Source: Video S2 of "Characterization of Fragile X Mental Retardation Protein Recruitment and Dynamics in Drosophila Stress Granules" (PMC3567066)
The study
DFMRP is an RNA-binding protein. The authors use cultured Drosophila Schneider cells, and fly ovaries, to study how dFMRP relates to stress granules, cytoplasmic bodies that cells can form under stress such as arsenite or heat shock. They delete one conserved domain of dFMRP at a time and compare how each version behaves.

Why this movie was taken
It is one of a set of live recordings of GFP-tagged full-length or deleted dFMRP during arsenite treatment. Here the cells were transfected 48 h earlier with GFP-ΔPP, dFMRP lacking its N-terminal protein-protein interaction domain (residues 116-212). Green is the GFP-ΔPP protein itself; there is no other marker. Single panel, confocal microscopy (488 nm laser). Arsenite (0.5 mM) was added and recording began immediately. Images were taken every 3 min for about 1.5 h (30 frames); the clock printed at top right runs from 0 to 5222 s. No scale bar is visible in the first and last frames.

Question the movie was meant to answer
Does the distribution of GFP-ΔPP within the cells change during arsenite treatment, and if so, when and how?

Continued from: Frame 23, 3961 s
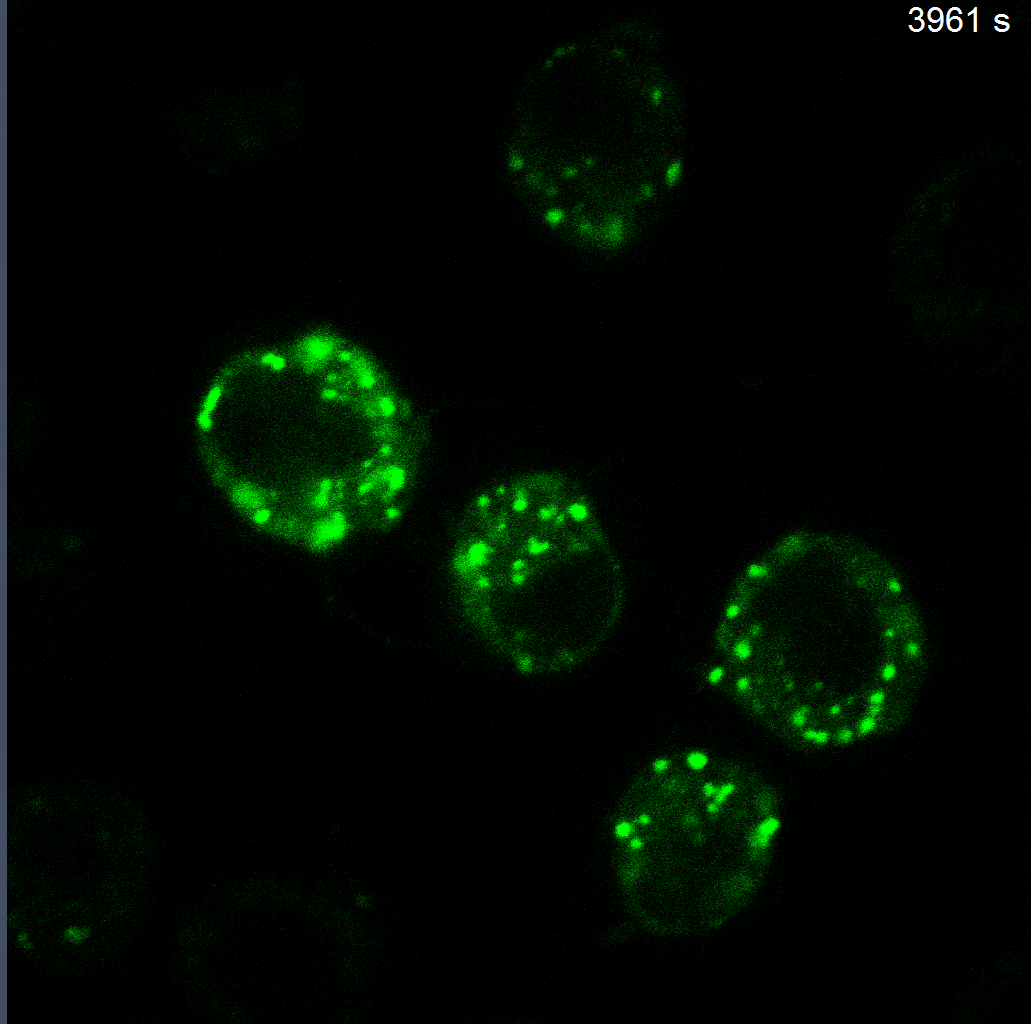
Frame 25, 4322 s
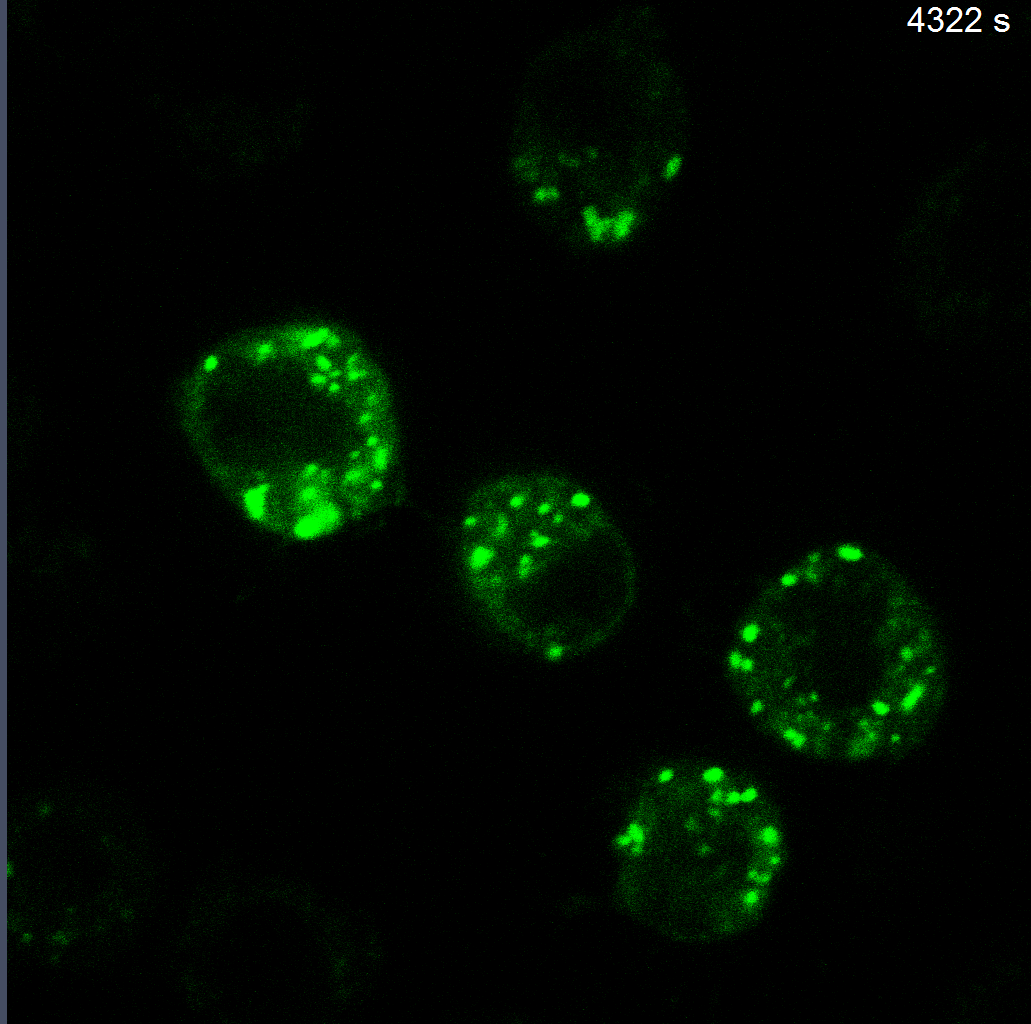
GFP-ΔPP granules keep touching and sometimes join, but much of what changes here is which bodies lie in the optical section. In the brightest cell, the rod beside the nucleus is a shorter, thicker, two-lobed body at 4141 s, but it is gone from that spot at 4322 s, with only a much smaller compact punctum nearby. Most of its material has therefore probably left the plane, so complete merging is not shown. In its neighbour, two adjacent puncta come into contact and then appear as one elongated body, a better case for joining, while the former lumpy mass looks rounder. In the weakly expressing cell, the hazy granule group comes into focus as a zigzag body that stays irregular over three minutes. It was probably assembled out of plane, and its shape would fit viscous or partly solid condensates, or granules that are only packed together.

The brightest cell's large edge body is sharp again at 4141 s, so its blurring was focal, not dissolution. The lowest well-expressing cell shows more separate puncta along one edge, but focal change is as likely as fragmentation. The rightmost cell's bulge retracts, its granules now inside a smooth outline. Diffuse GFP-ΔPP persists.

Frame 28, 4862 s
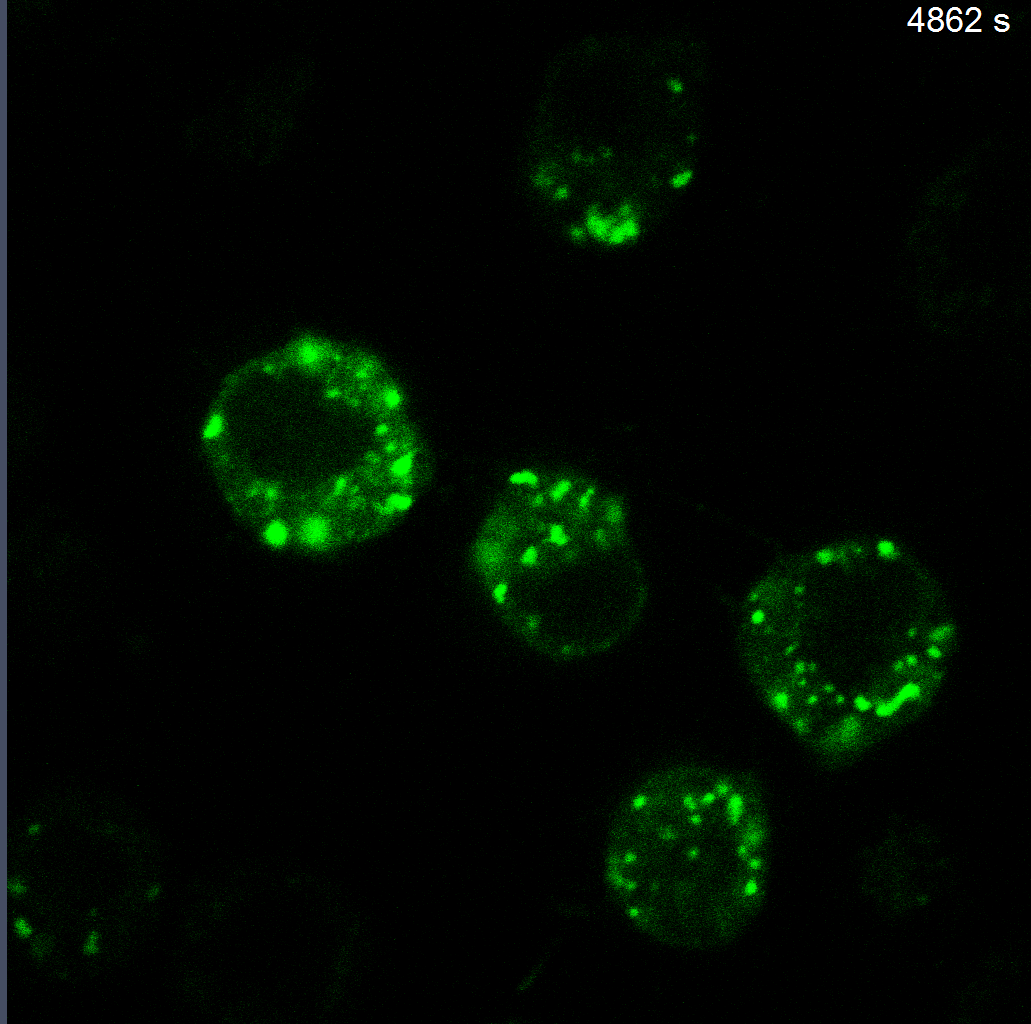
The cells are still rearranging their GFP-ΔPP granules rather than dissolving them, and contact does not always lead to fusion. In the rightmost cell, the short rod near the nucleus becomes a long, bent body by 4682-4862 s without rounding up, as if granules join end to end faster than they relax. The zigzag body of the uppermost, weakly expressing cell draws into a more compact mass but stays lumpy, and a lobed granule in the brightest cell's neighbour persists throughout. Such shapes favour viscous or partly solid condensates. In the lowest well-expressing cell, a tight cluster at one edge becomes separate puncta, so some clusters may be only loosely attached, though focal change could contribute.

The neighbour's once lumpy mass is now only a broad haze beside sharp granules, so it has probably sunk out of the section rather than dissolved. Granules may also travel: a punctum on the brightest cell's thin perinuclear rim lies further round it at 4862 s, but its size changes too, so it may be a different granule. The rightmost cell meanwhile pushes out a new blunt projection. The very faint edge cell shows larger, brighter puncta, perhaps late coarsening or better focus. Diffuse protein persists.

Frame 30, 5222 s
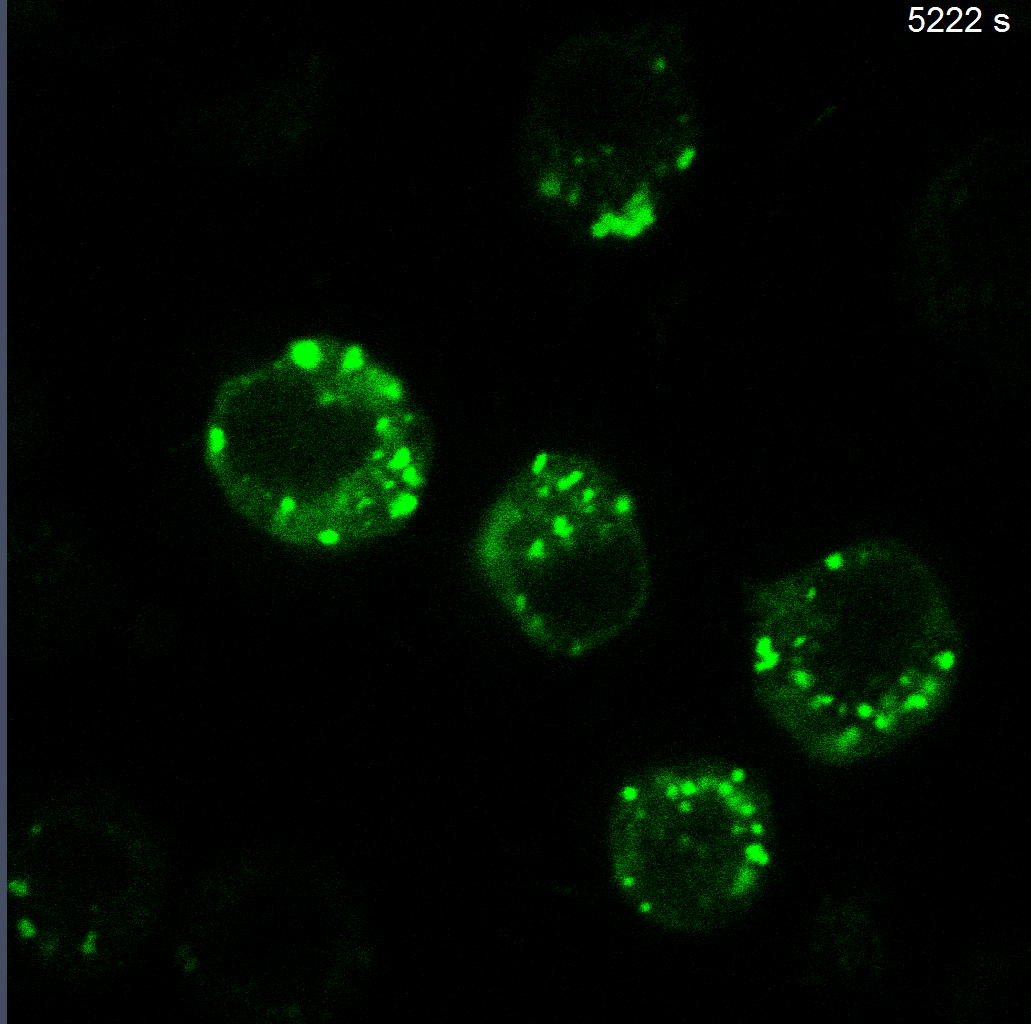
The GFP-ΔPP granules are still being rearranged at the end of 87 minutes of arsenite, with no sign of general disassembly. The rightmost cell's long, bent body resolves into separate granules by 5042-5222 s, so the earlier idea of end-to-end joining now looks too strong: its granules were probably touching or overlapping without merging, though a tilt out of focus could also split it. In the same cell, a lobed cluster appears at the opposite edge by 5222 s. The uppermost cell's mass spreads into an irregular shape instead of rounding up, which again favours sticky or viscous material. The rightmost cell's blunt projection flattens while a new corner forms elsewhere, so its cortex remains active.

Overall, GFP-ΔPP goes from mostly diffuse to granular within about 18 minutes. The granules grow until roughly 45-50 minutes, then stay near a plateau, with much of the protein still diffuse. The N-terminal interaction domain is therefore not required for the protein to enter these bodies, at least in cells that probably also hold intact endogenous dFMRP. Without a second marker or untreated cells, their stress-granule identity and arsenite dependence remain inferred.

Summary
Arsenite blocks translation initiation in many cell types, and mRNAs released from ribosomes can condense with RNA-binding proteins into stress granules. That is probably what these Schneider cells are doing with GFP-ΔPP. At 0 s the truncated protein fills the cytoplasm, largely excluded from nuclei, with puncta only in the weakly expressing cell. Tiny grains appear by 540 s, and all four well-expressing cells hold distinct granules by 900-1080 s. Their pace differs: at 1620 s the rightmost still has mostly fine grains, while its neighbours have larger bodies. Granules hold about 10-20% of the signal at 1080 s and 30-40% by about 2700-3060 s, growing severalfold in section area by recruitment and probably merging. After that the share and typical size show little further net rise, while granules keep touching, shifting and crossing the focal plane. Many stay lobed, and some apparent joins come apart. A diffuse pool remains, nuclei stay largely clear, and no cell shows general disassembly. The cells meanwhile change outline, so their cortex remains active.

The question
Yes: GFP-ΔPP shifts from mostly diffuse to granular, and the movie shows this clearly. Comparing 0 s with 1080 s or 1620 s is enough: grains begin by 540 s and are distinct in all well-expressing cells by about 18 minutes. Growth continues to about 45-50 minutes, followed by a plateau to 5222 s. Focal drift makes granule counts and individual fusions uncertain. The N-terminal interaction domain is therefore not required for the protein to enter granules. Whether these are stress granules caused by arsenite is only partly answered, without a second marker or untreated cells. In other work, Drosophila FMRP (FMR1) in S2 cells given the same arsenite dose gathers in foci with the stress-granule protein Caprin (PMC9243631). Endogenous dFMRP might also help recruit the truncated protein.

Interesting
1. The granules often touch without rounding up. The weakly expressing cell's large late mass is still irregular at 5222 s, 15 minutes after it was a zigzag. This could mean viscous or partly solid material, or clustered separate granules; FMR1 is reported to be largely immobile within S2 stress granules (PMC9243631). That mass came into focus from haze, so its origin, and any link to the early puncta, is unknown. Moderately sure of the shape; photobleaching recovery and fast z-stacks, compared with full-length dFMRP, would test the material.

2. The deleted protein starts smoother than full-length dFMRP. In the companion full-length recording, two moderately bright cells are already grainy at 0 s, with about 17% of their signal in bright structures and about 45% at 1080 s, against 0-2% and 9-18% in the four well-expressing cells here. The deleted domain may help dFMRP self-associate: the human KH0 region, at a similar position, tends to aggregate and has been proposed to help build FMRP granules (PMC9603430). Low to moderate confidence, with few cells and unknown expression and imaging differences. Expression-matched cells, with and without arsenite, would test it.

3. Condensation levels off while the diffuse signal still differs about twofold between well-expressing cells. If GFP-ΔPP condensed by itself above one fixed concentration, the leftover pool should be similar in each. It may instead be a client, limited by mRNA or partner sites. Low confidence, since display scaling and differences in focus affect brightness. Calibrated imaging over a range of expression levels would test it.

